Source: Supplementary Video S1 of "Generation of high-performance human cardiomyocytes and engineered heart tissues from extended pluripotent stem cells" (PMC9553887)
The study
The authors put human extended pluripotent stem cells (EPSCs) through a cardiomyocyte differentiation protocol based on Wnt modulation, and compare the resulting cells and engineered tissues with those from conventional human pluripotent stem cells.

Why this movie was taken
It documents a culture on day 15 of differentiation. The EPSCs come from the human iPSC line WTC (label in frame: EPSWTC-CM). They were kept in mTeSR1 medium for 2 days before differentiation, then given 2.5-7.5 µM CHIR 99021 at day 0 for 48 h (Wnt activator) and 5 µM IWR-1 plus 2.5 µM IWP-2 at day 3 for 48 h (Wnt inhibitors). Single panel, transmitted light, no fluorescent marker described. Frame interval, playback speed and scale are not given. The file is taken to be S1 from its order and label; Video S2 uses the same WTC-derived cells but a different pretreatment (FGF2 and TGFβ).

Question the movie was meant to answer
What do the cells look like and do on day 15 after this protocol, is there any movement in the culture, and if so where and with what timing?

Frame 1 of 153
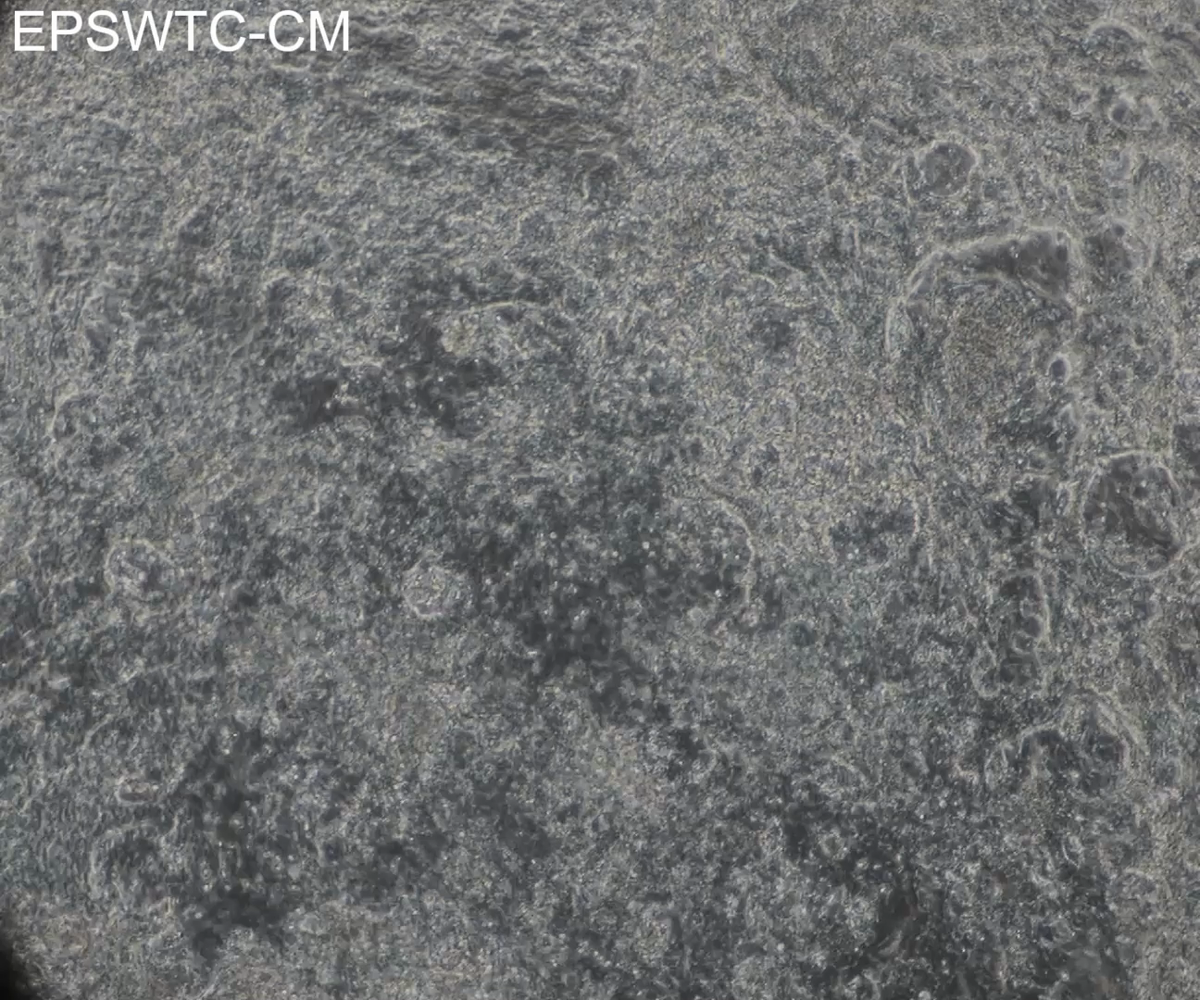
By day 15 the EPSC-derived cells have grown into a dense, nearly confluent and uneven sheet. Individual cell borders are hard to pick out among the grainy, piled-up cells. Denser patches, probably multilayered, lie beside darker, smoother areas that may be thinner or made of other cell types, and rounded outlines, most numerous toward one side, look like domes, vesicles or cysts. Phase contrast shows thickness and texture, so it cannot say which cells are cardiomyocytes.

The protocol borrows the embryo's order of signals. CHIR inhibits GSK3, stabilising β-catenin and pushing pluripotent cells toward mesoderm; IWP-2 then blocks Wnt secretion and IWR-1 stabilises Axin, and this fall in Wnt lets mesoderm become cardiac. In other human pluripotent lines, beating usually starts around days 7 to 12. Immature cardiomyocytes fire spontaneously, calcium entry triggers further release from the sarcoplasmic reticulum, myosin pulls on actin, and gap junctions pass the action potential on, so a connected sheet contracts nearly together while non-muscle cells are only dragged along.

The movie therefore tests whether this sheet contracts, how widely, and whether its regions share one rhythm. One still cannot distinguish rest from contraction, so this frame serves as the reference position.

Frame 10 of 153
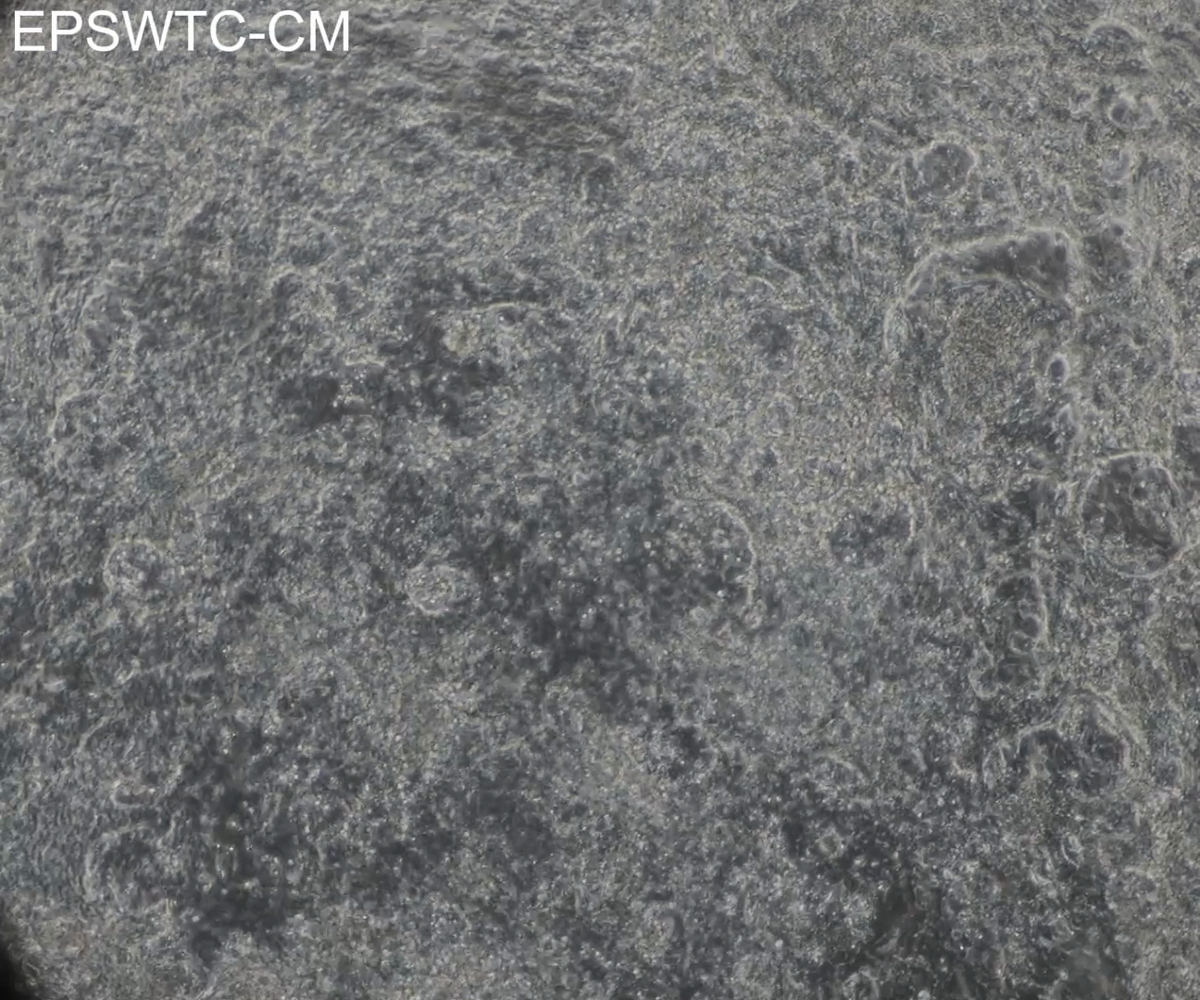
The sheet is already contracting when the movie opens, and the shortening probably moves from the rounded cluster into the dark area beside it. The cluster starts round and narrow. From about frame 2 to frame 10 it shifts away from the vesicle by some 8% of its own width and lengthens along that line by about 5%, while the gap between vesicle and cluster reopens. The dark area behaves the opposite way: cluster and curved border come closer until about frame 7, then begin to part. Tissue around the cluster is therefore lengthening while the dark area ahead shortens.

The large cysts at the far side hardly move, so the tissue is deforming, which stage drift would not produce. Crawling is far too slow for such a step at any likely frame rate, whereas coupled myocytes shortening one region after another would do it.

The largest movement need not mark the strongest contraction or the pacemaker, because displacement follows whichever neighbour is pulling. Return and repetition would establish beating.

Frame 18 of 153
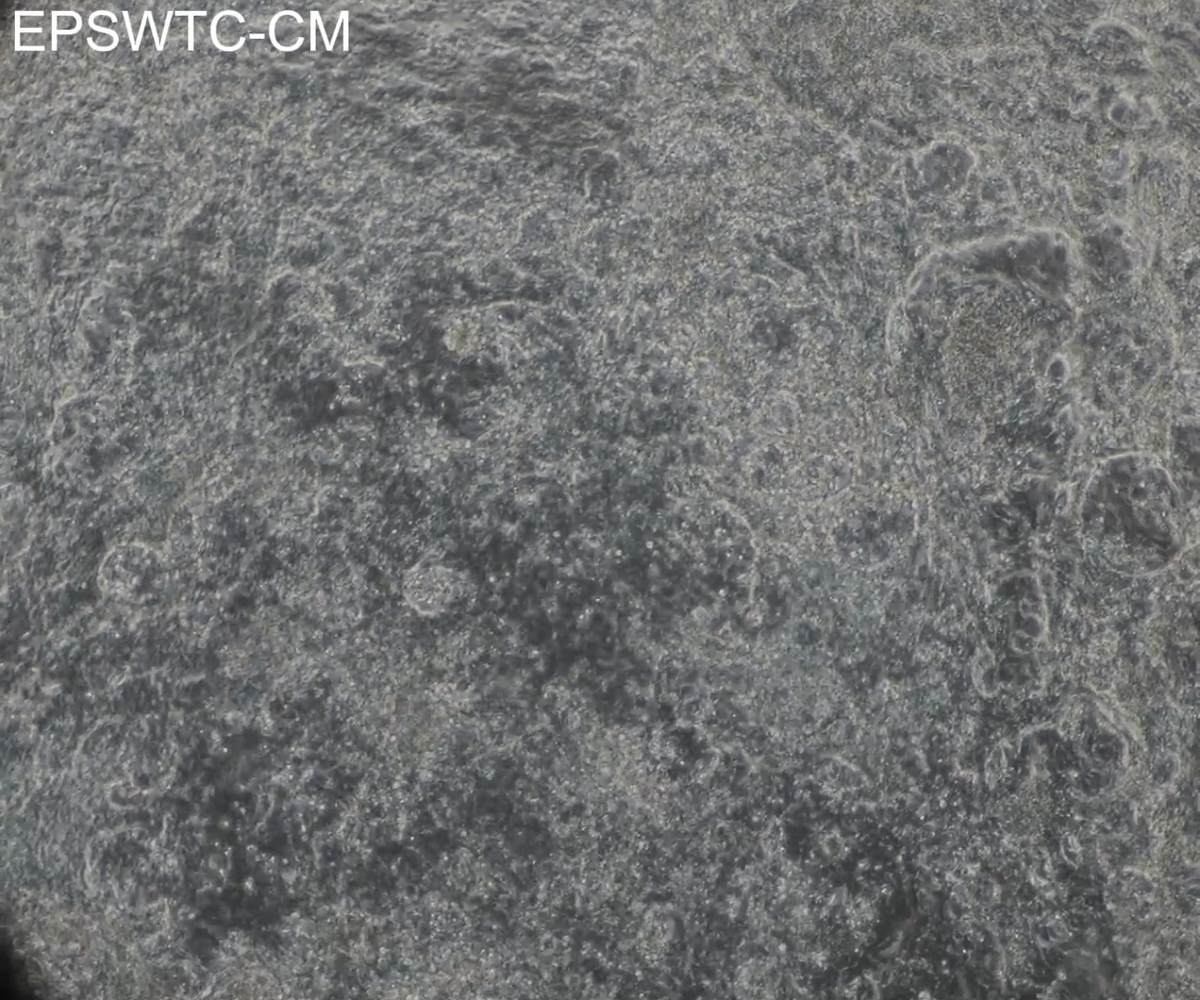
The contraction leaves the centre and reaches the tissue beyond the curved border, while the dark area behind it relaxes. The border swings toward the cysts, the gap between cluster and border widens again, and the dark patch beyond the border shrinks to little more than half its earlier extent by about frame 15. The cluster slips back toward the vesicle by about 6% of its width and keeps the elongated shape it now has at rest. Contraction therefore visits the regions in order instead of seizing the whole sheet at once.

A second change begins on the vesicle side. The ring-shaped vesicle and the folded structure slide outward, and from about frame 15 the tissue around the fold starts to shorten. The vesicle is probably being drawn toward that new focus, so its movement is more than recoil.

In the regions left behind, cytosolic calcium is presumably being pumped into the sarcoplasmic reticulum by SERCA and expelled by the sodium-calcium exchanger, so cross-bridges detach and stretched tissue recoils. The large cysts again hardly move.

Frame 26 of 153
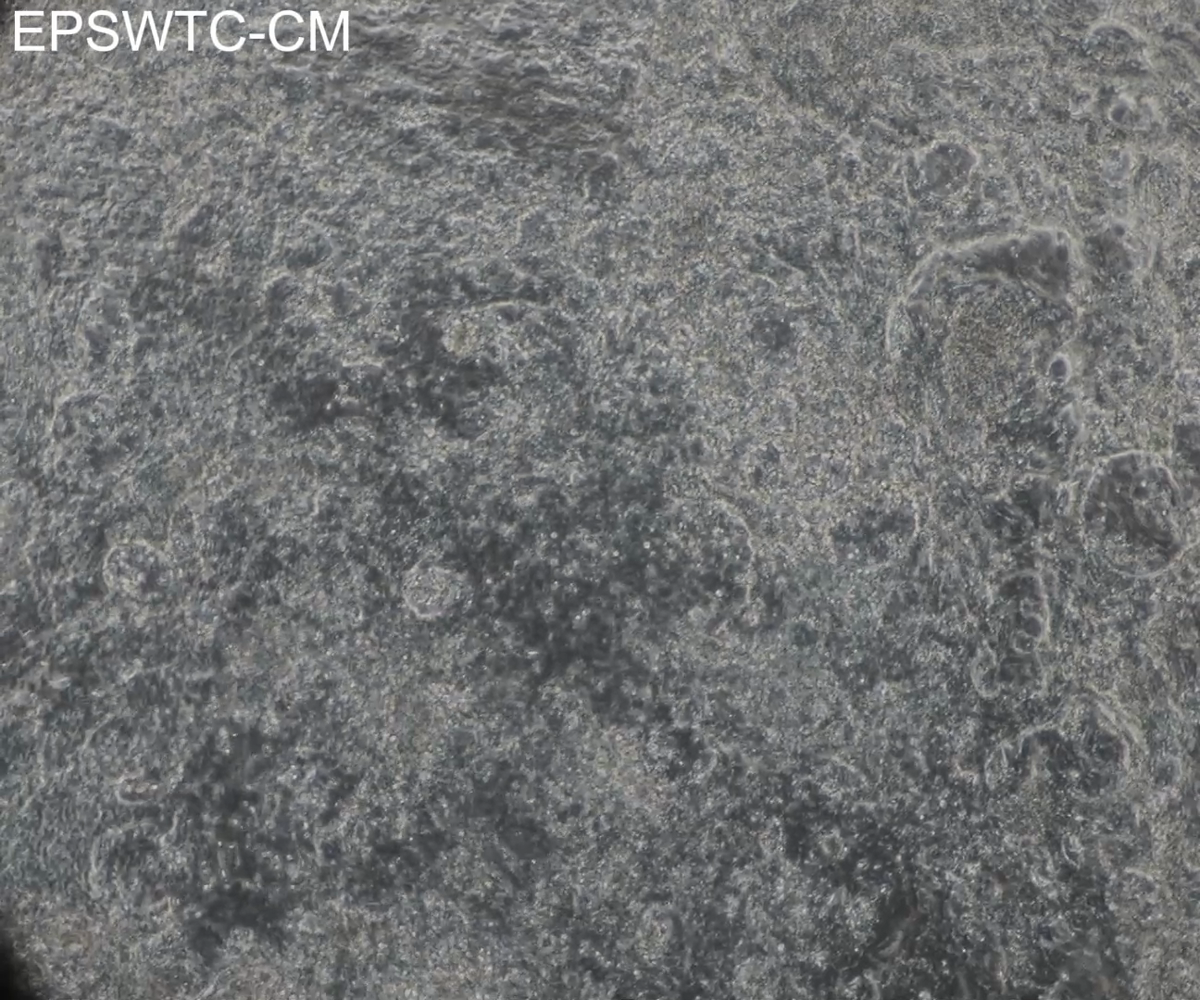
A second contraction is under way on the vesicle side, where the sheet pulls hardest so far. Tissue around the folded structure loses about 9% of its area, with the peak near frame 21, and the fold moves inward by roughly one seventh of the cluster's width. The vesicle follows from about frame 21, and by frame 25 the tissue around it is fully shortened. The gap between vesicle and cluster closes, the cluster is drawn slightly toward the vesicle, and from about frame 24 it narrows and begins to look round.

Later onset at each region farther from the fold fits excitation spreading from cell to cell, each group of myocytes shortening as the action potential arrives. Elastic recoil would fade with distance and could not make the outer tissue shorten this strongly. The tissue beyond the curved border meanwhile finishes relaxing, so one beat ends at the far side as the next enters.

The rounder cluster marks local shortening, and its elongated form marks rest. The large cysts move only slightly.

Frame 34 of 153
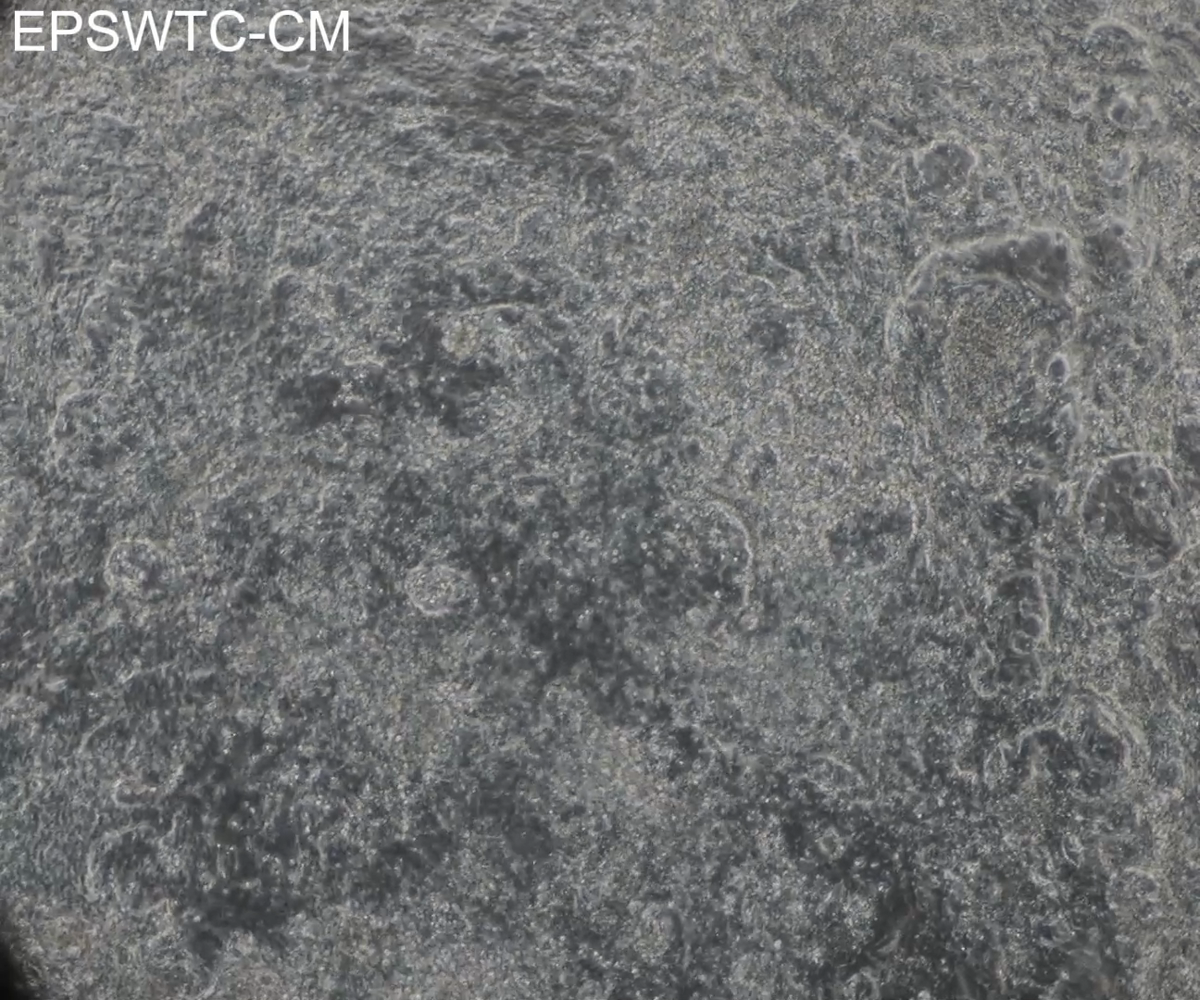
The second contraction sweeps through the centre, which shows that the sheet beats repeatedly. The cluster is narrowest and roundest at frames 29 to 30, when the myocytes in and around it are most shortened. From about frame 28 it moves away from the vesicle by some 7% of its width and regains its elongated shape as the shortening passes into the dark area, whose contraction peaks near frame 33. Cluster and curved border are drawn together over the same frames.

The order is the same as before, and it now runs from the folded structure to the vesicle, the cluster and the dark area over about 12 frames. Each region contracts nearly as strongly as or more strongly than its successor, which a wave of excited myocytes would do and passive drag would not. Excitation probably passes through gap junctions, although no electrical marker shows it.

The cluster makes this movement about 27 frames after its first, which sets the beat interval in frames. The fold begins to slip outward as tension there falls. The cysts hardly move.

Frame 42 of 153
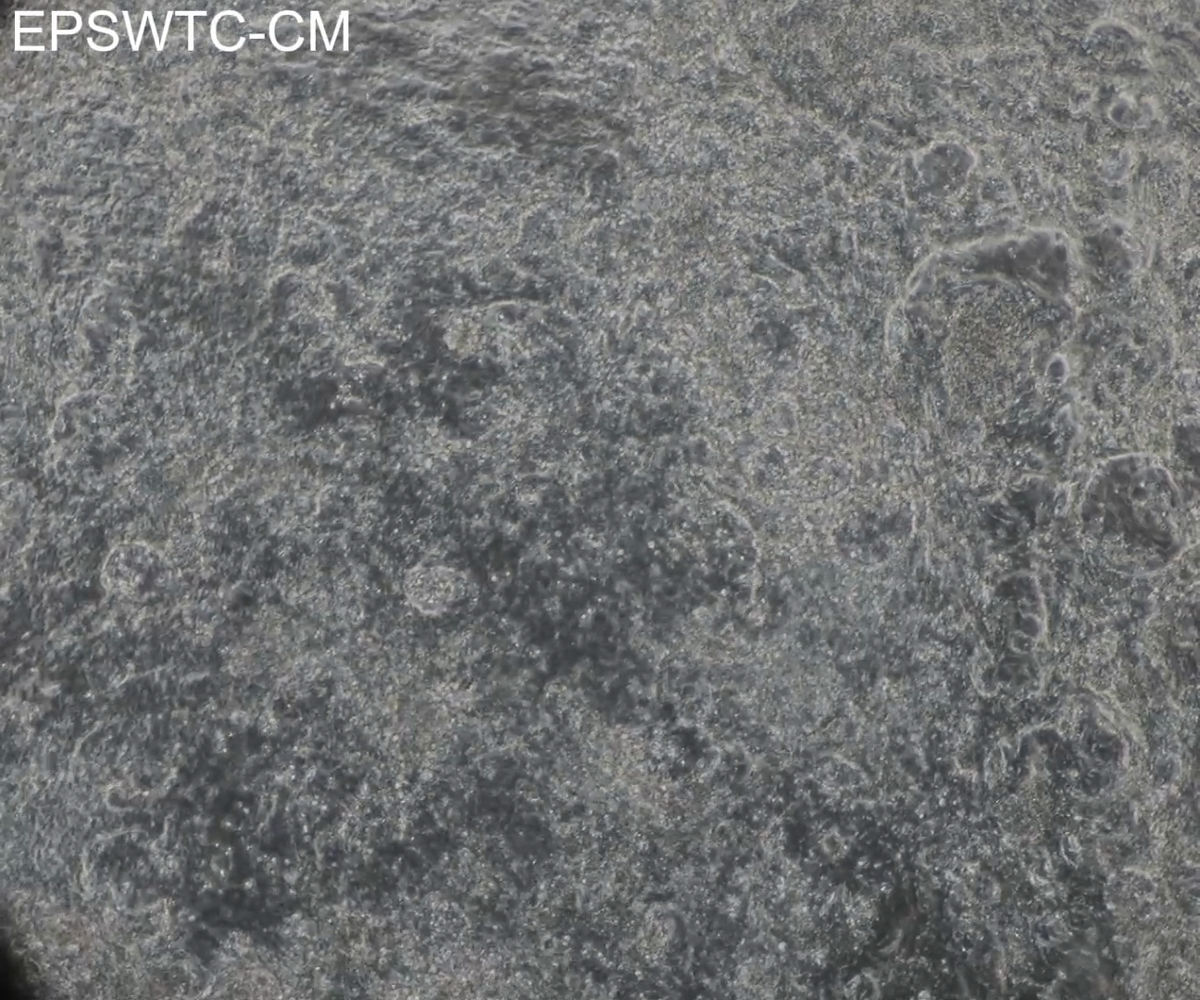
The second contraction passes from the dark area across the curved border and into the tissue beyond it. Tissue at the border is most shortened near frame 38. The border then swings toward the cysts, and the dark patch beyond it shrinks by nearly half as its own myocytes contract, with the peak near frame 42 and a loss of about 8% in area, roughly twice that of the centre. Behind the wave the cluster slides back toward the vesicle from about frame 39 and keeps its elongated resting shape, so the dark area between cluster and border lengthens again.

Cluster and border moving apart fits release of the zone between them. At each place in this sheet shortening takes about three frames and release five or more, the fast-on, slow-off course expected when calcium release is abrupt and its removal slower.

The vesicle and the fold slide outward and down toward the outermost tissue, where shortening is just beginning again. The cysts, next to the strongly contracting patch, hardly deform.

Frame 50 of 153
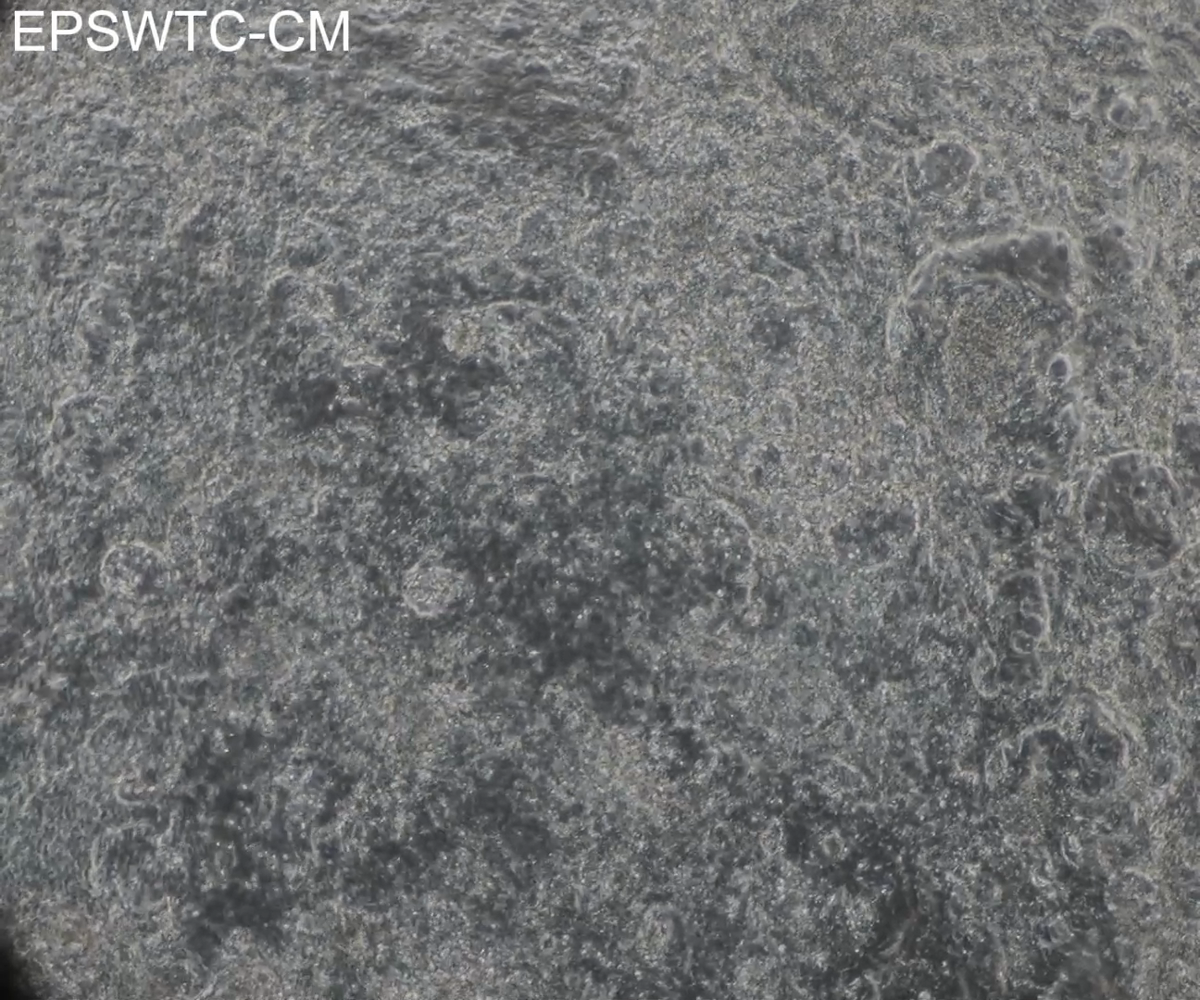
A third contraction starts on the vesicle side while the second dies away beyond the curved border. Tissue around the folded structure shortens sharply from about frame 43 and is most contracted near frame 47, about 26 frames after its previous peak. The fold moves inward from about frame 46. The vesicle waits until about frame 48 and then begins to follow. Its rim is a full circle while it waits, because the shortening has not yet reached it.

The patch beyond the border regains its extent as its myocytes relax. The cluster creeps toward the vesicle by about 4% of its width with little change of shape, probably pulled by the contraction approaching from that side.

The local inward movement of the fold is therefore the leading edge of a full beat, not delayed recoil. The beat entering now follows the last after a similar interval, which supports a steady pacemaker or a repeating circuit upstream. If the wave travels as before, the vesicle and then the cluster should shorten next.

